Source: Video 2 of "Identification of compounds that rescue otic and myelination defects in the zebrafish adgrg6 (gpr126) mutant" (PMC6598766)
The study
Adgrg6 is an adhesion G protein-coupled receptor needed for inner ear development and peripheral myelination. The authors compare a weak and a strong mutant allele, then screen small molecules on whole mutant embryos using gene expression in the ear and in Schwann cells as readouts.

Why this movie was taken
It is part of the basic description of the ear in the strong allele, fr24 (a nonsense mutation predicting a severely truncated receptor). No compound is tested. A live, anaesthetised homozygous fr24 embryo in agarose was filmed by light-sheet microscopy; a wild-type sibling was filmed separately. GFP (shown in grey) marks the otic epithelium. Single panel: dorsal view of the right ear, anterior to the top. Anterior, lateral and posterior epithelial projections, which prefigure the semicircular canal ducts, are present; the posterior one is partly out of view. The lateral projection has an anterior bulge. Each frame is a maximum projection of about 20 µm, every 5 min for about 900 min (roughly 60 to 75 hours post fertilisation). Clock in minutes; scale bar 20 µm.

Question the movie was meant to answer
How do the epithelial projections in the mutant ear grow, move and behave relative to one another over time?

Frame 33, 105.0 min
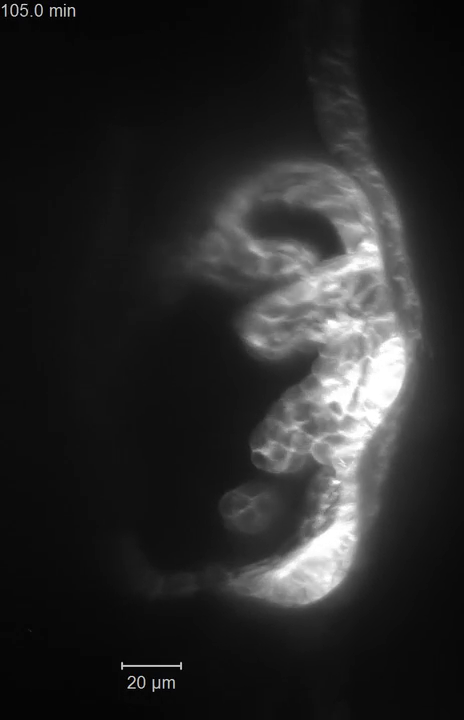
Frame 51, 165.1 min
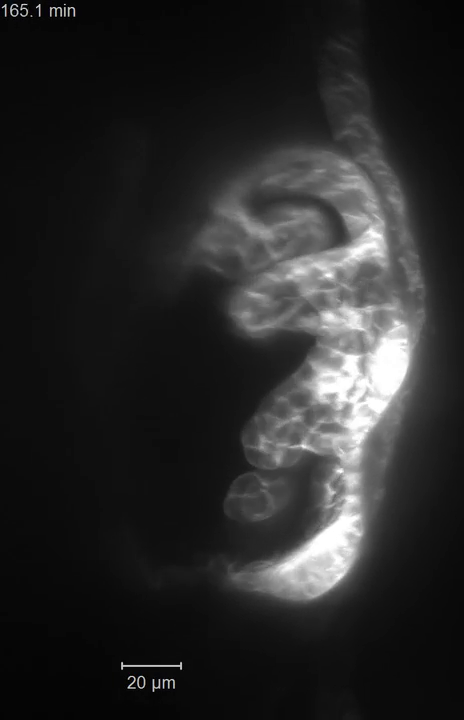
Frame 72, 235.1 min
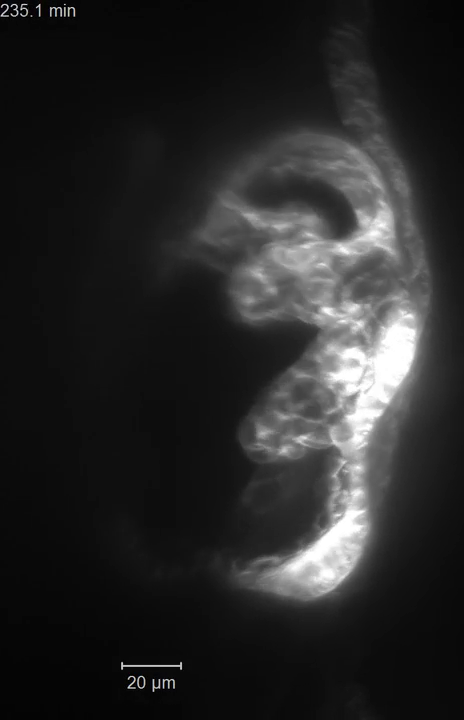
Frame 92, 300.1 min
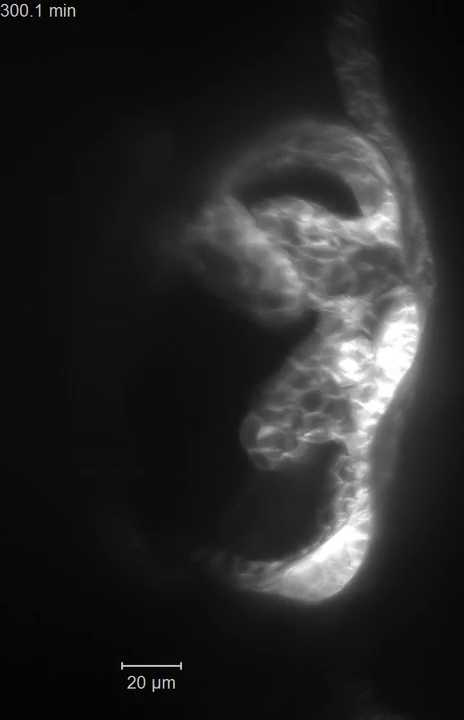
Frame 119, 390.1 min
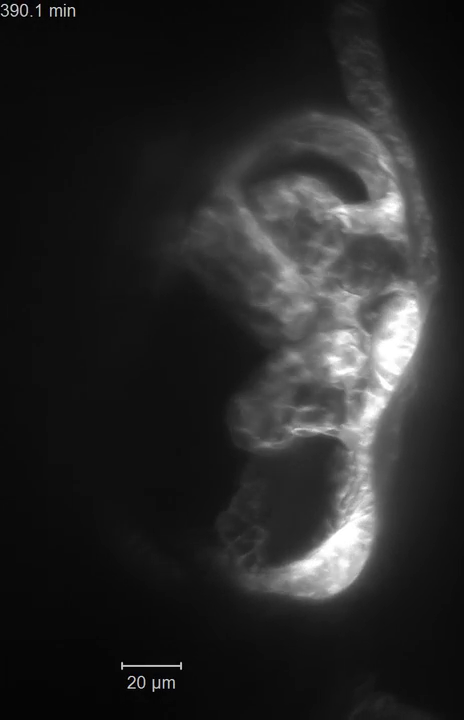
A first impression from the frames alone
Projections exchange positions within about 25 min, like a mechanical snap-through. Seen: at about 280 min (frame 86) hazy anterior tissue overlies the bulge and the lumen pocket is wide open. By 300-305 min the anterior projection slants back across the bulge tip on the central-lumen side, and the bulge bows into the pocket behind a crisp oblique boundary. The posterior lobe barely changes, which argues against a simple whole-sample refocus. Inference: unfused, matrix-swollen fingers that block each other may store elastic load and release it by buckling or slipping past. On this reading, failed fusion would turn steady growth into sudden rearrangements. Rolling through the roughly 20 µm sampled depth remains the main alternative.

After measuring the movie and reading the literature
Unfused ear tissue fingers abruptly swap places
In one movie of a mutant fish ear whose tissue fingers fail to fuse, two touching fingers shift slowly for over an hour and then change places within about 20-25 minutes, but the flattened images cannot show whether stored elastic force drove it.

What cannot be tested comes first: there is one mutant movie, one swap, no depth data and no force measurement. Cause and frequency are therefore open.

In a normal zebrafish ear, fingers of epithelium meet and fuse into pillars. In adgrg6 mutants they do not. The first reader saw the anterior finger and the bulge of the lateral finger trade places in about 25 min.

That swap is present (1 of 1 mutant movies). With duplicate frames removed, change in the front of the ear is the largest in the movie at 290-295 min while the back stays quiet. In an untargeted patch scan after the first hour, 16 of the 20 highest scores fall at 280-305 min. A true whole-image jump at 365 min affects every region, so a refocus would have been recognised.

The anterior tip first leaves the pocket slowly, from about 210 min. Hazy tissue then lies over the bulge, and the pocket edge moves in 6.5-9.4 µm in 20 min before slowing. Part of that is one tissue replacing another at the edge, so I also followed strips inside the bulge. They moved 2.3 µm near the base to 5.9 µm nearer the tip in 25 min, roughly four to six times their earlier rate, as if the bulge bent about its base. Crista, posterior lobe and wall moved 0.1-0.7 µm. Ear length does not dip, so I find no sign of pressure loss.

Some measurements weaken the case. The edge nearest the base was as fast at 150-160 min, and one lower strip shows little burst. A wall patch slid 1.7 µm sideways. The first hour is also restless. The wild-type movie reaches similar single-patch scores and is not a matched control.

My reading is an abrupt slip or roll of two unfused fingers past each other, necessarily through depth. 'Snap-through' says more than the images do: the pair was already moving and accelerating beforehand, no recoil was measured, and steady rotation seen in projection is not excluded.

The source paper, the nearest work I opened, already says the fingers 'roll around one another as they find space with least resistance', and its stills at 165 and 325 min bracket the swap. Left as new is the time course only. Two likely sources of earlier description could not be opened. Reslicing the 200-slice stacks already recorded would show how much is depth; cutting one finger just before the slip would test stored load.

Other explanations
1. Steady rolling that looks sudden as tissue crosses the slab edge (25%). For: projection of selected slices, change of tissue at the edge, low-contrast tip at 285-290 min. Against: bulge strips that stay in view speed up themselves. Rotation at constant rate can still vary in projected speed, so it is not excluded.
2. Stage or focus shift, or changed slices (under 3%). Against: posterior region, crista and lobe unaffected; the true global jump hits all regions.
3. Ear-wide pressure loss through the endolymphatic sac valve, active at these ages (PMC6008045) (under 5%). Against: ear length rises +1.4 µm in 275-305, +1.2 in 235-265, +2.0 in 305-335, no dip. Only outlines in one slab were tested.
4. Contraction, or loss of a weak tip adhesion, as trigger (about 20%, overlapping with the slip). No marker, untested.

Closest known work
Nearest: PMC6598766 (opened), the source: same swap described as rolling and growing past; left as new is only its time course (slow, then a 20-25 min burst confined to the pair).
PMC11475505 (opened by search terms): review, overgrowth and failed fusion, speculation on mechanosensing; no dynamics found.
PMC9458858 (opened by search terms): unfused projections in ext2 mutants, hyaluronan/proteoglycan gel model; no slip found.
PMC6008045 (opened by search terms): slow inflation and rapid deflation in the endolymphatic sac, a different structure.
PMC10273346, PMC10952222 (opened by search terms): nothing on this found.
PMC4007713 (Geng 2013) and PMC8722442 (Munjal 2021): not available, so prior description there is not excluded.

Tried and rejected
Refocus, drift or splice: rejected by the quiet posterior region and the 365 min positive control. Ear deflation: no dip. Pocket-area segmentation failed; replaced by edge tracking. Bulge-tip patch track unusable, and bulge_mid patch weak (correlation 0.49); replaced by strips inside the bulge (correlation at least 0.73 for the four quoted; the lower strip b345lo fell to 0.57). High-frequency contrast as depth cue: indecisive. Wild-type patch scan: does not separate the genotypes; at equal sampling the event has 31-32 high patches against a wild-type maximum of 20, but the mutant's first hour (up to 63) and 360 min (29) also exceed or approach it. Second candidate at the posterior pair, 720-725 min (7.4 MAD): tissue entering the slab would look the same, so not counted.

